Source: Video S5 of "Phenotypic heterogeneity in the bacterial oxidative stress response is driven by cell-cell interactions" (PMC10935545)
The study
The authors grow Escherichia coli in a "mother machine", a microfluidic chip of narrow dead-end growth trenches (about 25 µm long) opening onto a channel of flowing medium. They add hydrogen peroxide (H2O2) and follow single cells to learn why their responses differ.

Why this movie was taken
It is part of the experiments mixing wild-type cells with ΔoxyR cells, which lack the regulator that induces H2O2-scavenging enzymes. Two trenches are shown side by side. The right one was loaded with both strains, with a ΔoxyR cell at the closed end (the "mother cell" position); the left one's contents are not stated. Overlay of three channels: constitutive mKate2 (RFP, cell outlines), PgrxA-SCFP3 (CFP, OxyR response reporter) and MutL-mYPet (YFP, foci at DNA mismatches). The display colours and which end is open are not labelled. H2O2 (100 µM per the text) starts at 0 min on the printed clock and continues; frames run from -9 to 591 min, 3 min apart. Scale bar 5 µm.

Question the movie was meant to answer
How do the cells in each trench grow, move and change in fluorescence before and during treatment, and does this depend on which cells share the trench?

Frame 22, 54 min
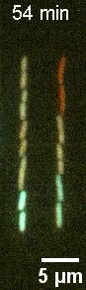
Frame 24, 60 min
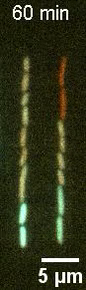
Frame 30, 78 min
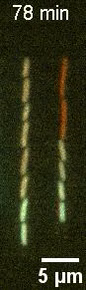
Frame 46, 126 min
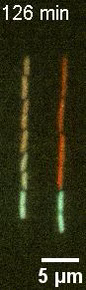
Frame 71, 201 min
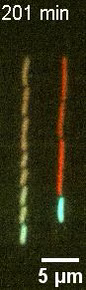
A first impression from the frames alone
Sheltered ΔoxyR cells appear to undermine their own shelter by growing into the space of their protectors. Seen: from 78 to 126 min the uninduced pair lengthens from about 11 to 18 µm, while the wild-type cells beyond it fall from four to one lineage. ΔoxyR elongation then falls off and stops by about 140 min. Established: growth at a closed end pushes outer cells out of a finite trench. Inference: protection lets ΔoxyR biomass expand, which ejects the scavengers and exposes it. The result is a self-limiting spatial feedback in which arrested cells lock the trench with room for only about 7 µm of wild type. Cumulative damage could give the same timing.

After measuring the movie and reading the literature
Shielded mutants push out their own protectors
Bacteria that cannot switch on their peroxide defences keep growing at the back of a narrow trench while normal cells shield them, and their growth pushes most of the shielding cells out before they stop, which the source paper already states and plots.

The tests that would settle cause, changing the shield independently of time and measuring peroxide at the mutants, cannot be run on these movies. What follows is seen in four mixed trenches.

In the right-hand trench the closed-end ΔoxyR cells keep elongating after peroxide arrives, at about 0.9 per hour between 40 and 75 min, behind wild-type cells that have switched on their reporter. Because a closed end lets growth push only outward, the wild-type column shrinks from about 20 µm to a single lineage of 3-7.6 µm. Mutant growth falls to 0.55 per hour at a mean shield of 8.6 µm, 0.30 at 7.4 µm and nearly nothing by 130-145 min, and never restarts. The reader's numbers hold, except that the 'pair' becomes three cells.

Is the shield the cause? Video S4 has three more such trenches. Three of four in total push the wild type down to a short shield and stop at 8-9 µm, at 84 to 114 min. Within these three, shield length predicts growth better than time (errors 0.10 in each, against 0.12-0.24). The fourth goes against it: its mutants slowed by about 80 min and stopped with 15 µm of wild type still outside. Once it is included, time predicts better than shield. It began with the shortest column, so early damage may explain it, but that is untested. Ejection of protectors thus fits three of four trenches; it is not necessary for arrest, and exposure history probably matters. Mutants without wild type fall to near zero growth within about 40 min.

The core is not new. The source paper says mutants grow until the wild-type cells exit, and the Figure 4E legend says wild-type number falls as mutants 'grow in the trenches and push them out'; the panel plots both counts and the plateau. The combined supplement adds nothing further on this. The general logic, unprotected cells expanding until protection limits them, is known for beta-lactam resistance. What is left is a label and a rough relation with an exception.

One detail I did not find in the paper is that the mutant nearest the wild type stops first. This is clear in two of four trenches and shows no trend in mutant-only trenches (7 of 14), where growth is too low for a strong test. It could mean that mutants scavenge a little at low peroxide. It is a lead, to be tested by ranking arrest by position across many mixed trenches.

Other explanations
1. Cumulative damage, or damage history plus shield: about 30%. For: all four trenches fall below 0.4 /h within 75-114 min; time predicts better than shield across all four; S4 trench 2. Against time alone: S4 trench 1 stops about 25-30 min before the main trench and trench 4, at a similar shield. Shield and time are collinear inside each trench.
2. Mechanical packing: about 3%. For: not tested directly; the failure to restart after the mouth empties at 540 min does not exclude it, since the mutants are then fully exposed. Against: equally long wild-type columns grow throughout.
3. Block length itself (self-shading or nutrient): about 2%. Prediction by ΔoxyR length is no better overall (0.20, 0.16, 0.09), and S4 trench 2 stops at 9.4 µm against 16-18.5.
4. Display, drift or segmentation artefact: under 2%. Septa flatten visibly in the raw kymograph.

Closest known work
Nearest: PMC10935545 (opened; source): same movie, claim and a plotted example. Left over: the feedback label, a rough shield-rate relation from 3 trenches, and the exception. 
PMC3779801 (opened; Yurtsev 2013): sensitive cells grow when resistant cells inactivate a beta-lactam and the resistant fraction settles at an equilibrium; same logic, but well mixed and without ejection. 
PMC2453231 (opened; 'Cheating on the Edge'): simulation in which non-producers die without a producer in their neighbourhood; same local limit, no experiment. 
PMC8443724 and PMC3033426 (abstracts only): mixed resistant/sensitive colonies under antibiotic; Prochlorococcus protected by H2O2-scavenging neighbours.

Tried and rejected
Universal shield threshold: rejected, 1 of 4 trenches arrests at 15 µm and shield then predicts worse than time. Fixed-time clock as sole cause: disfavoured by S4 trench 1. First outside-in measurement used the CFP-defined edge, which wild-type glow could bias, and lost septa of newly divided cells; the septum-darkness tracker kept the effect in 2 trenches and weakened it in 2. My earlier use of the 540 min emptying against mechanical packing: withdrawn. S3 as a replicate: not usable.

